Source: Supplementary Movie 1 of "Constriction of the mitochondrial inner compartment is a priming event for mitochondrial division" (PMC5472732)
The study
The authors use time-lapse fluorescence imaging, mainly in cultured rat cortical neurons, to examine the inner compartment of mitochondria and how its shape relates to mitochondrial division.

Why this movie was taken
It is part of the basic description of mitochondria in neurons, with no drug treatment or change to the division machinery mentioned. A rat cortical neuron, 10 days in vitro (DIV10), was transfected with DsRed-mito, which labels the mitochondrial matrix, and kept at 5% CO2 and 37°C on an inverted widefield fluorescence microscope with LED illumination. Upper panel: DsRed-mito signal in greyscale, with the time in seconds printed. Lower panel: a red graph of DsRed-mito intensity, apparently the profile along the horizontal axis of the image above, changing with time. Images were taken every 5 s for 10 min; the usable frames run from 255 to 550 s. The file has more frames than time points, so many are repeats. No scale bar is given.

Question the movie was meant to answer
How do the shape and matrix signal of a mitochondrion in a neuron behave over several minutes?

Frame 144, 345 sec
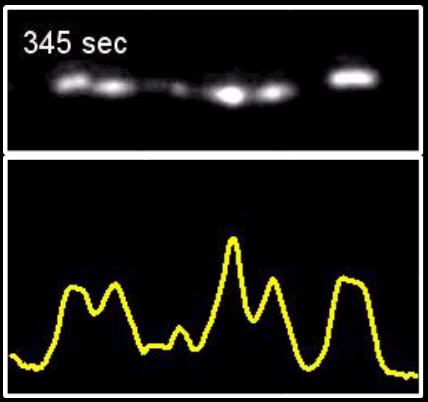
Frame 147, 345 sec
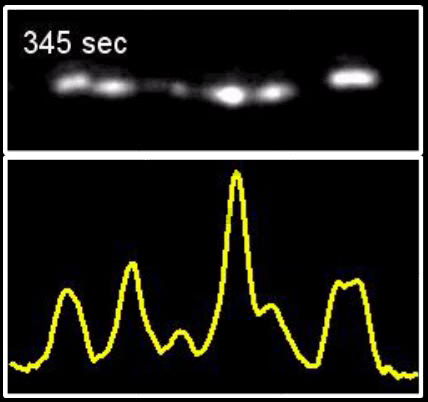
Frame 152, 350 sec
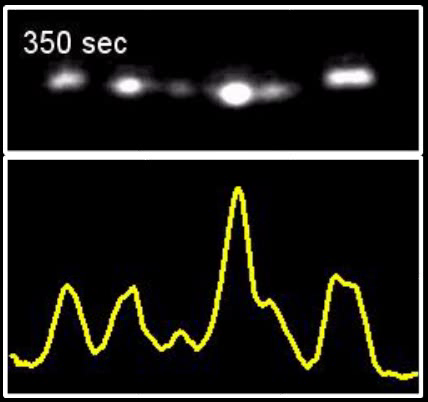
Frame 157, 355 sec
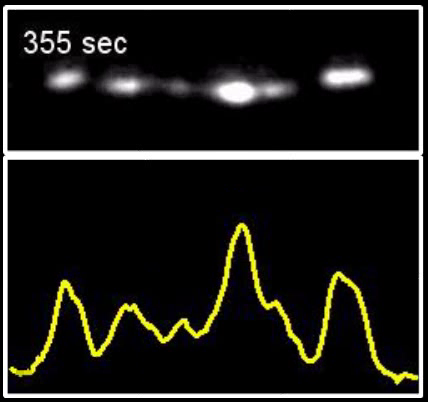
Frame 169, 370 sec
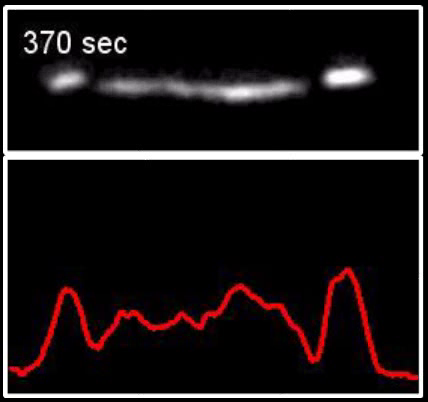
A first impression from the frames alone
Probable division occurs at a place the second constriction had narrowed, about 165 s after that narrowing. Seen: mid-shaft falls to roughly half its signal at 345-355 s, refills, narrows again on its own from 445 s, and parts at 505-515 s. Inference: an earlier inner-compartment constriction may mark or weaken a later division site. The competing reading is strong: this was already the dimmest part of the resting shaft at 255 s, so a pre-existing thin spot could explain both. This is a single case.

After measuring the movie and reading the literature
Mitochondrion splits where it had narrowed before
One nerve-cell mitochondrion pinched at three places, recovered, and about 165 seconds later came apart at one of them, which was already a thin stretch and never clearly the deepest pinch; the source paper already shows this mitochondrion and says division follows at one of the pinched sites.

What cannot be tested comes first. Whether a reversible constriction marks or weakens a later division site needs many mitochondria with resting thickness mapped, and Drp1 and ER labels. This movie has one mitochondrion and one division, and the other three movies use dominant-negative Drp1, which inhibits division.

The observation itself is real. The mitochondrion beads at 345-360 s, returns to a tube, and comes apart mid-shaft. Signal at the future parting point falls from about 1390 to 430-590, refills to 1461 by 365-370 s and is nearly gone by 505-510 s. Fragments move apart at 515 s, as the right-hand piece approaches and joins its neighbour. Total signal is stable. Relative to the rest of the shaft, the point is back to resting level at 375-385 s (0.701 against 0.742, SD 0.044) and below it from about 390 s (0.591), so slow thinning starts before the visible step at 445 s.

The parting point (x 160-166) matches the event minimum within 5 pixels in 3 of 4 event frames; at 345 s the minimum was 20 pixels away, in a trough broad enough to include it. The first reader's rival is also supported: before the event the shaft's thinnest point lay within 10 pixels in 10 of 16 frames, where 14% is expected by chance. Yet only 4 of the last 9 frames before the event agree, whereas 12 of 12 do at 445-500 s. A pre-existing thin site is my preferred reading (about 50%), but renewed thinning within 25 s of refilling and the sharper position afterwards are what priming (about 35%) would predict. The movie does not separate them.

Constriction depth did not choose the site here. Of three interior constrictions one divided; the left one fell to 2-12% of rest at 350-360 s and lasted longest, without dividing. The dividing site was clearly deepest in 0 of 5 event frames, tied with the right-hand site in 3 and shallowest in 2.

The source paper already contains the finding. Fig. 1a,b is this mitochondrion, and the text says division often follows at only one of multiple constricted sites. Figs 4a and 6a and Supplementary Figs 1a and 8b show further constriction-then-division cases. I found no comparison with resting thickness or depth. The nearest other paper opened, PMC4755738, reports several constrictions of which only some divide. Red-dye phototoxicity can cause similar beading (PMC11853634) and is not excluded. The finding is correct, already reported, and what remains rests on one mitochondrion.

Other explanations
(1) Constriction primes or weakens the later division site, in line with the authors' model: about 35%. For: event minima within 5 px of the parting point in 3 of 4 frames; renewed thinning from about 390 s; population link between CoMIC and division (Fig. 1e,f). Random positions fall as close to one of three 350 s minima in 4% of cases, 6% within the dim stretch. Against: that minimum was chosen after the fact, it was 20 px off at 345 s, n = 1, and 2 of 3 constricted interior sites did not divide during the movie, one of them (x about 94) far deeper and longer-lasting.
(2) Coincidence in a broad dim stretch: about 10%. Troughs are 16-34 px wide, so positional agreement is easy.
(3) Pulling: about 5% as the cause of site choice. The right fragment shifts to the right-hand mitochondrion and joins it at 510-525 s, but the matrix gap was near zero at 505 s.
(4) Imaging artefact: disfavoured by stable total signal. Phototoxicity as a cause of the beading is not excluded (PMC11853634). Matrix signal alone does not show outer-membrane scission before the fragments move apart at 515 s.

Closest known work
PMC5472732 (source, opened): same mitochondrion and same statement; lacks, in what I read, comparison with resting thickness or constriction depth. PMC4755738 (opened): several actin- and Drp1-marked constrictions, only some divide; same principle, different cells, ionomycin. PMC11853634 (opened): reversible red-dye phototoxic pearling in fission-deficient fibroblasts; similar shape, no division site question. PMC13627768 (passages and abstract): review saying no continuous sequence from pearling to scission is established. Abstract only: PMC9725753 (ER-associated fission and fusion nodes, a candidate fixed site); PMC9410301 (transient calcium-dependent constrictions without DnmA in Aspergillus). Left as new: only the resting-thickness and depth comparison in one mitochondrion.

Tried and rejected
My first claim that the dividing site was the shallowest of three constrictions was too broad. Ratios to rest (left / mid / right): 290 s 0.03 / 0.54 / 0.52; 345 s 1.19 / 0.32 / 0.33; 350 s 0.02 / 0.31 / 0.17; 355 s 0.12 / 0.41 / 0.31; 360 s 0.10 / 0.71 / 0.69. It is shallowest clearly in 2 of 5 frames (350, 355 s), ties with the right site in 3, and at 345 s the left site had not constricted. Also withdrawn: dimming 'from about 410 s' (it is about 390 s). Also rejected: focus, bleaching, repeats; the graph panel as a time-matched readout (a check failed on an array mismatch and was rerun); the 4-6% random-position figure as significance; the Movie 2 tip retraction at 8:45 as a clear division. Event 1 (290 s) also lowered the mid region, minimum x=171, so event 2 is not unique.

